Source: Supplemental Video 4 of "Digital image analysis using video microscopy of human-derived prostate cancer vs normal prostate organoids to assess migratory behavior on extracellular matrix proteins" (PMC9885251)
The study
The authors grow organoids from needle cores of prostate tumors and matched normal prostate tissue taken at surgery, place them on defined matrix proteins and film them. The identity of the cells in the organoids was not confirmed.

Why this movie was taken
It is the representative example of a tumor-derived organoid on glass coated with Laminin-511, a laminin that in the prostate coats smooth muscle cells and nerve axons. Other movies show Laminin-332, normal-derived organoids and RWPE-1 spheroids. The match to this condition rests on the file number; nothing in the frames names the tissue or coating. Single panel, greyscale, apparently transmitted light; no fluorescent marker is mentioned. The organoid was removed from Matrigel before plating. One image per hour, 24 frames, printed clock 0 to 23 hr, at 37°C and 5% CO2. Scale bar 100 µm.

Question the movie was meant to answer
How do the shape and outline of the organoid behave over about a day on this substrate, and when does any change occur?

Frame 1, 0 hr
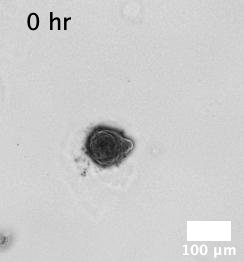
The organoid is a compact ball of cells, presumably epithelial and grown from a prostate tumor core, though their identity was not confirmed. In epithelial organoids generally, cadherin junctions and cortical actomyosin tension hold cells together and keep the cluster round, while integrins can anchor the outer cells to matrix. Laminin-511 is bound mainly by α6β1, α6β4 and α3β1 integrins in other cells. Freed from Matrigel and set on the coated glass, the organoid faces a contest: if adhesion and Rac-driven protrusion overcome cohesion, its edge cells should spread and flatten; if cohesion wins, it should stay rounded. The hourly frames test which happens, and when.

At 0 hr cohesion dominates. The organoid is about 110 µm across its longest axis and so thick and densely packed that it blocks most of the light, hiding individual cells and any lumen. One blunt bulge breaks its roundness, probably a bud or small attached cluster formed in culture rather than a response to laminin. No flat lamella or emigrating cell is evident at its margin, so firm attachment cannot yet be inferred. The granules beside it are probably shed cell fragments, and the faint surrounding texture may be residual Matrigel, although very thin protrusions could escape detection here.

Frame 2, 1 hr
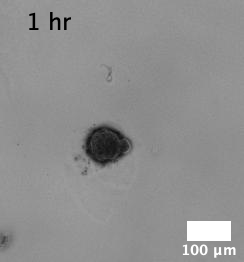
The organoid still holds together as a ball after an hour, and cohesion continues to outweigh spreading. Its overall span is almost unchanged, and its margin shows no flat lamella and no departing cell. The one local difference is in the bulge, which has gone from a blunt cone to a shorter, rounder cap with a clearer boundary against the main mass. Cells there have probably rounded up under cortical actomyosin tension, as clusters freed from a surrounding gel often do. A slight roll or settling of the organoid could give the same outline, and the darker illumination, perhaps with a small focus shift, makes the edge harder to compare.

The granules beside the organoid have kept nearly the same places, so they are probably stuck to the coating or to residual gel. The organoid has not drifted appreciably either, which fits early attachment but also simple resting under gravity. If integrins have engaged laminin, they have not yet driven visible spreading.

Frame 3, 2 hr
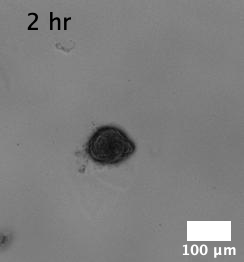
The organoid is still a cohesive ball about 110 µm long, but it is not yet held firmly in place. Its whole body has shifted roughly 7 µm toward the bulge, while specks on the glass have stayed put. Without a lamella at its margin, this is more likely a small roll or slide than crawling driven by integrin traction. A loose fragment nearby has moved much farther, so fluid motion could contribute, although traction from cells hidden underneath cannot be excluded.

The bulge has become a blunt cone again, merging smoothly with the main mass, and the internal contours have changed too. This reversal weakens my earlier idea that its cells rounded up under actomyosin tension; rotation, or a focus change, now explains the cap better. The granules have also shifted by different amounts, so at least some are probably only loosely held, rather than stuck as I suggested. Laminin-driven spreading has still not visibly begun.

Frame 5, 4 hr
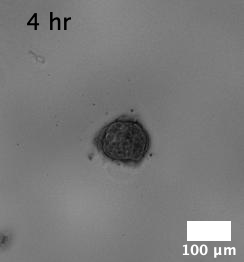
The organoid is probably starting to adhere and spread, as its outline changes in a new way by 4 hr. A paler, uneven fringe now borders much of it, stretching the overall span to nearly 140 µm. At 3 hr there was only a faint tuft on one side and the bulge had largely merged into the body. The fringe probably consists of edge cells flattening as integrins engage laminin and actin pushes their margins outward. Residual gel or the bulge rolled underneath could look similar, so it needs to persist and widen.

The dense body is also changing. Its projected area has grown by roughly a third in two hours, from about 115 by 90 µm to 125 by 110 µm, and its centre transmits more light at each step, revealing granular texture. A pile that becomes both wider and clearer is probably getting thinner, although a changed focus or orientation could add to this.

The organoid has meanwhile shifted about 35 µm past stationary specks, in both hourly steps, so attachment is not yet firm. A nearby granule and the faint arc below moved broadly with it, suggesting shared drift or a gel tether; fringe traction could contribute, but the movement began before the fringe was clear.

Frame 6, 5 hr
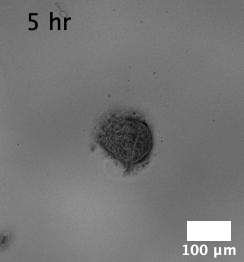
The organoid is now probably gripping the substrate and spreading, unevenly. The fringe seen at 4 hr has persisted and become more ragged. On the side toward the former left-hand fringe, the sharp rim of the core has dissolved into granular, uneven tissue, while the opposite side keeps a smooth, round edge. A new tuft reaches about 25 µm beyond the lower margin, taking the longest span to roughly 150 µm. Edge cells there are probably extending actin-driven protrusions over the laminin as cohesion locally yields. The nearly straight margin between the tuft and the left corner suggests actomyosin tension between two anchored points, though a roll or focus change could also alter these contours.

The body has moved only about 5–10 µm this hour, less than before, which fits firmer attachment. A granule beside it shifted about 20 µm, so it is not fixed to the glass. Small dark specks along the margin could be blebs, shed fragments or protrusion tips; no intact cell has clearly left.

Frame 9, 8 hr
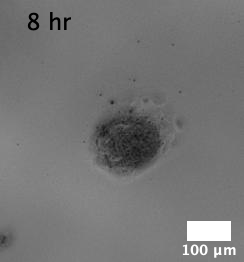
The organoid is now clearly spreading, flattening against the substrate while staying one cohesive mass. Most of the gain is at the edge: the dense body widens only modestly, to about 150 by 135 µm, with perhaps 10–30% more area than three hours ago, whereas the thin margin around it grows much more. Cells are probably moving outward from the pile as integrin adhesion overcomes cohesion, since division could add only a little in this time.

The front is unsteady. At 6 hr the organoid was teardrop-shaped, with a streaky fan at the upper right; by 7 hr the fan had shortened and the body had broadened. By 8 hr a thin, ruffled apron reaches some 50 µm beyond the dense tissue there, probably lamellae of edge cells, though residual gel is possible. Rounded, cell-sized outlines at its rim could be leading cells, blebs or debris.

A pale, sharply edged oval of about 20 by 30 µm opened at the lower left of the body at 6 hr and was no longer distinct at 7–8 hr. It may be a small lumen or blister that closed or was covered, or a fold.

The body's centre has moved less than 10 µm overall, supporting firmer attachment. The lower tuft and straight margin vanished by 6 hr, so they were not the lasting anchors I suggested.

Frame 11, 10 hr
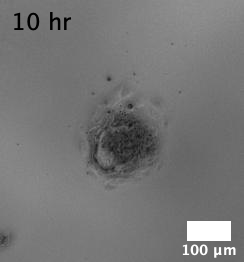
The organoid is changing from one-sided spreading to spreading around most of its margin, while its interior opens out. By 10 hr a thin, ruffled skirt lies beyond the dense tissue at the top, left and bottom, where the lower edge was still smooth at 8 hr. Its longest span reaches about 240 µm, and the outer cells are probably extending lamellae over the laminin. On the right, the apron has shrunk or faded. The rounded outline at its tip may not have vanished: a similar one lies farther round at the upper right at 9 and 10 hr, so that cell probably moved counterclockwise along the rim.

The interior has also reorganized. By 9 hr a dark curved ridge had appeared on the left, and by 10 hr it bounds a pale pocket roughly 25 by 50 µm, near where a smaller pale oval showed at 6 hr. Tissue there has probably thinned as edge cells pulled outward, although a reopened lumen or a fold could look the same. The pocket's pale centre shifts counterclockwise around the core in the last hour, a first hint that the inner tissue may be turning too.

The dense core stays in place and no cell has clearly left, so cohesion persists. A nearby granule moved about 50 µm, mostly in the first hour, and is probably loose debris.

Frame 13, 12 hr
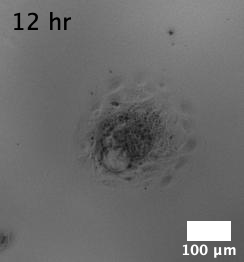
The organoid has become a broadly spreading sheet around a thicker core, with its fastest advance now on the right, where I had described the apron as shrunken or faded at 10 hr. The thin margin there moves roughly 60 µm outward in two hours, bringing the overall width to about 270 µm, while the dense core does not widen. This suggests cells leave the pile to supply the sheet, rather than the whole mass sliding.

The core is also beginning to turn in place. Its texture and the pale pocket both shift counterclockwise, by something like 15–30° over the two hours, and a dark granule over the upper margin appears displaced about 60 µm the same way in the last hour. Crawling cells have probably begun to share a direction around the mass.

Separate oval bodies, about 15 by 25 µm, appear in the right-hand zone by 11 hr and are more numerous along the right and lower right by 12 hr. They are probably the thicker, nuclear regions of flattened leading cells. Faint material joins them to the mass, so none has clearly escaped.

The pale pocket rounds up by 11 hr and persists at about 60 µm across, with a smooth, curved rim. That weakens my traction-thinning explanation and favours a fluid-filled lumen or blister held open by pressure, although a fold remains possible.

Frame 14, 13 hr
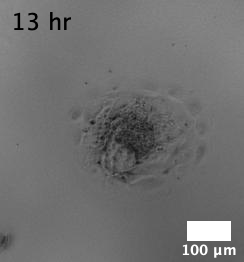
The organoid is still feeding cells from its pile into the surrounding sheet, while its core keeps turning. The core's texture rotates counterclockwise by roughly 20° in the hour, carrying the pocket from the lower left toward the bottom, and a dark granule on the upper left moves nearly 70 µm the same way. The darkest tissue has shrunk only slightly, but on the left it is giving way to paler, granular tissue, probably where the pile is beginning to thin. The sheet widens to roughly 310–320 µm.

The leading cells are probably arranging into a rim. Oval bodies now curve around the right and upper right, with a similar one on the left. A smooth, bright arc lies just inside those at the upper right. It may mark the border between thin leading cells and thicker tissue behind, or a tensed actomyosin cable. Advance remains uneven: the right gains perhaps 20 µm, while the upper-left fringe has retracted or faded.

The pale pocket has lost much of its smooth, dark lower rim and now contains folds and granules. That weakens my pressurized-lumen reading: it has probably partly collapsed or was a fold, though tissue may simply overlie it.

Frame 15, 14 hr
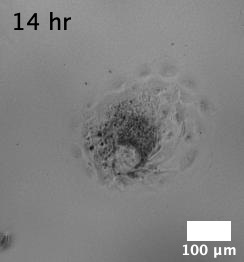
The organoid's sheet now advances mainly at the top, where leading cells move the margin about 45 µm outward in an hour while overall width stays near 320 µm. Four oval bodies, probably the nuclear regions of flattened cells, now arch along the upper and upper-right rim. A bright, scalloped border behind them moved outward too, so it travels with the front, fitting a step in thickness or a cable linking the cells.

The cells keep circulating counterclockwise, and the core turns with them. The pocket has now come round almost directly below the core, and the core's texture turns about 20° in the hour. Dark granules on the left flank, and probably the oval on that rim, move some 60–85 µm the same way, an angle nearly twice as large, although hourly sampling leaves individual identities uncertain. Epithelial colonies can rotate like this without any confining border, with faster cells at the edge [PMC9943890].

The pocket's rim is again sharp and nearly circular, about 60 µm across, so my partial-collapse reading was probably wrong; a lumen or blister fits better. Straight streaks beside it suggest stretched cells or tension folds. The dark core is now smaller, so the pile is thinning, though brighter illumination may exaggerate this. No cell has clearly escaped.

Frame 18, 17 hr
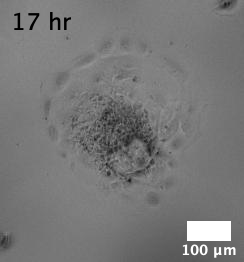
The organoid is now spreading as a coordinated sheet whose cells both advance and circulate. Its span grows from about 320 to 380 µm, mostly toward the top, left and bottom, while the right margin barely moves. A leading dark granule travels about 130 µm down the left flank and around beneath the pocket, with a second following it, and the rim ovals shift from the upper right to the upper left, although individual ovals remain hard to follow. The core turns the same way at a steady rate of about 15–17° per hour, and the granules at its margin run somewhat faster. Such rotation probably needs cells to align their polarity through intact junctions, and the continuous bright border behind the ovals fits that coupling.

The pile keeps feeding the sheet: its dark centre has become paler and granular over a broader area, consistent with thinning. The pocket is carried from below the core to its lower right, about 50° in three hours. It also widens to about 100 by 75 µm and becomes lobed, a second pale area having opened beneath the core by 16 hr, perhaps as two lumens or blisters join, so its tight circular form was temporary. One oval body protrudes at the bottom, probably a leading cell; detachment is not clear.

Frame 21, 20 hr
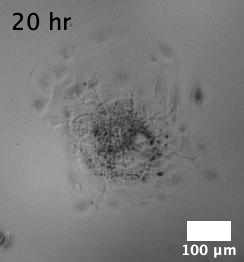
The organoid keeps rotating counterclockwise as it spreads, but its core is slowing and its smooth circular front gives way to an angular one. One rim cell carrying a granule can be followed from the left flank to the lower left, about 220 µm in three hours and fastest between 18 and 19 hr. It sweeps roughly 25° per hour around the core. Granules at the margin of the pile move at only some 15–35 µm per hour, about 13° per hour, and the innermost tissue turns about 7°, half its earlier rate. Because the outside now outpaces the inside, drift or rigid turning is unlikely; the rim cells are probably crawling actively in a shared direction, with the core following more weakly.

By 20 hr the span exceeds 400 µm, but the front has split into lobes: the continuous border behind the upper ovals is broken, and the left flank has drawn in behind the passing cell. If an actomyosin cable linked these cells, it was not lasting; unequal traction probably pulls the sheet apart locally, which could also weaken the coupling that turned the core.

The pocket's clear opening, now directly right of the core's centre, shrinks to about 35 µm, through partial collapse or overlying tissue. The new dark body to the right is probably floating debris. No cell has clearly escaped.

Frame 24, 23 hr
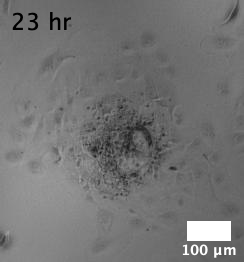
The organoid is shifting from a coherent sheet toward dispersing cells: traction at the edge is probably beginning to outpull the cell-cell junctions. By 23 hr flattened cells lie across a zone of roughly 470 µm, or more than 500 µm with the outlying cells on the right, with gaps between many of them, while the granular core keeps its place. The lower-left leader moves mainly outward, about 100 µm in three hours. At the lower right, a long process links the mass to a spindle-shaped end at 22 hr; an hour later only a faint strand leads to that cell, so the link has thinned but has not clearly broken. The upper-right cell has its own complete outline but lay at the edge of the field an hour earlier, so it probably arrived from outside rather than escaping from this organoid.

The collective turning has nearly stopped. The core rotates only about 10–15° in three hours and the granules around it move counterclockwise at little more than 10 µm per hour, as expected if cells that no longer share a continuous front pull in separate directions. The pocket reopens to about 45 by 65 µm, making the earlier narrowing temporary.

The dark body I called floating debris was replaced by a pale, granular patch nearby at 21 hr, and in that frame alone a dark, sharply outlined oval of about 40 by 25 µm lay on the sheet above the core. Drifting debris, or a cell that rounded up and respread, perhaps in mitosis, could explain either.

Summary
The organoid began as a thick, cohesive ball about 110 µm across, probably kept round by cell junctions and cortical tension. It stayed compact and could still shift on the substrate for about three hours. By 4 hr the dense body was wider and clearer and had a pale fringe, which became ragged at 5 hr as drifting slowed. This suggests that integrins were gripping the laminin and edge cells were protruding. By 8 hr a thin apron had formed, and by 10 hr a skirt surrounded most of the mass. Cells then probably moved from the thinning pile into a sheet about 320 µm wide at 13–14 hr and 380 µm at 17 hr. From about 10–11 hr the whole organoid also turned counterclockwise: the core rotated about 15–20° per hour until 17 hr, while cells at the edge went faster. At about 20 hr the front had broken into lobes and the core had slowed. By 23 hr flattened cells, many separated by gaps, covered roughly 470–500 µm around a granular core that had almost stopped turning, so edge traction was probably beginning to outpull the junctions.

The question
The movie answers this clearly for one organoid. Its outline stays compact through 0–3 hr, first changes at 4–5 hr, and spreads unmistakably by 8 hr. The margin becomes irregular on most sides at 10 hr, rounder with a rim of cells at 13–17 hr, then angular and broken at 20–23 hr. The 0, 4, 10, 14 and 23 hr frames show the sequence. The onset is less exact, because focus and illumination change early and thin lamellae have little contrast. The final boundary is also uncertain, since some peripheral cells probably came from outside. In the companion example movies, a tumor-derived organoid on Laminin-332 spread between about 6 and 8 hr, whereas a normal-derived organoid on Laminin-511 was still round at 14.5 hr. These are single examples, so they cannot show that Laminin-511 or tumor origin caused this behavior.

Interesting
1. Collective rotation. The pocket moves from the lower left of the core at 10 hr to below it at 14 hr and to its right by 20 hr, in step with the core's texture, and granules and rim cells circulate the same way. The turning is clear from about 11 hr and fades after 17 hr, before and during the break-up of the front. Cells may share polarity through junctions; freely expanding colonies of T84 intestinal cells also rotate without confinement [PMC9943890]. I am confident of the rotation, less of its cause. Test with labelled nuclei at 5-minute intervals and E-cadherin blockade.

2. A persistent pocket. A pale oval shows briefly at 6 hr; from 9 hr a pocket widens, narrows and reopens while being carried round, and a second pale area lies below it from about 16 hr. This could reflect lumens or blisters under changing pressure, or folds; I am unsure which. A round opening also appears in the normal-derived organoid after it spreads, so it need not be tumor-specific. Test with confocal sections, ZO-1 and apical markers, and ion-transport inhibitors.

3. Late loss of cohesion. Rim cells may strain their junctions or partly lose epithelial character. Gaps are visible, but no escape is proven: one long process thins without clearly breaking, and the most isolated cell probably entered from outside. Test by tracking cells and staining E-cadherin, vimentin and prostate epithelial markers, with α6 integrin or myosin inhibition.

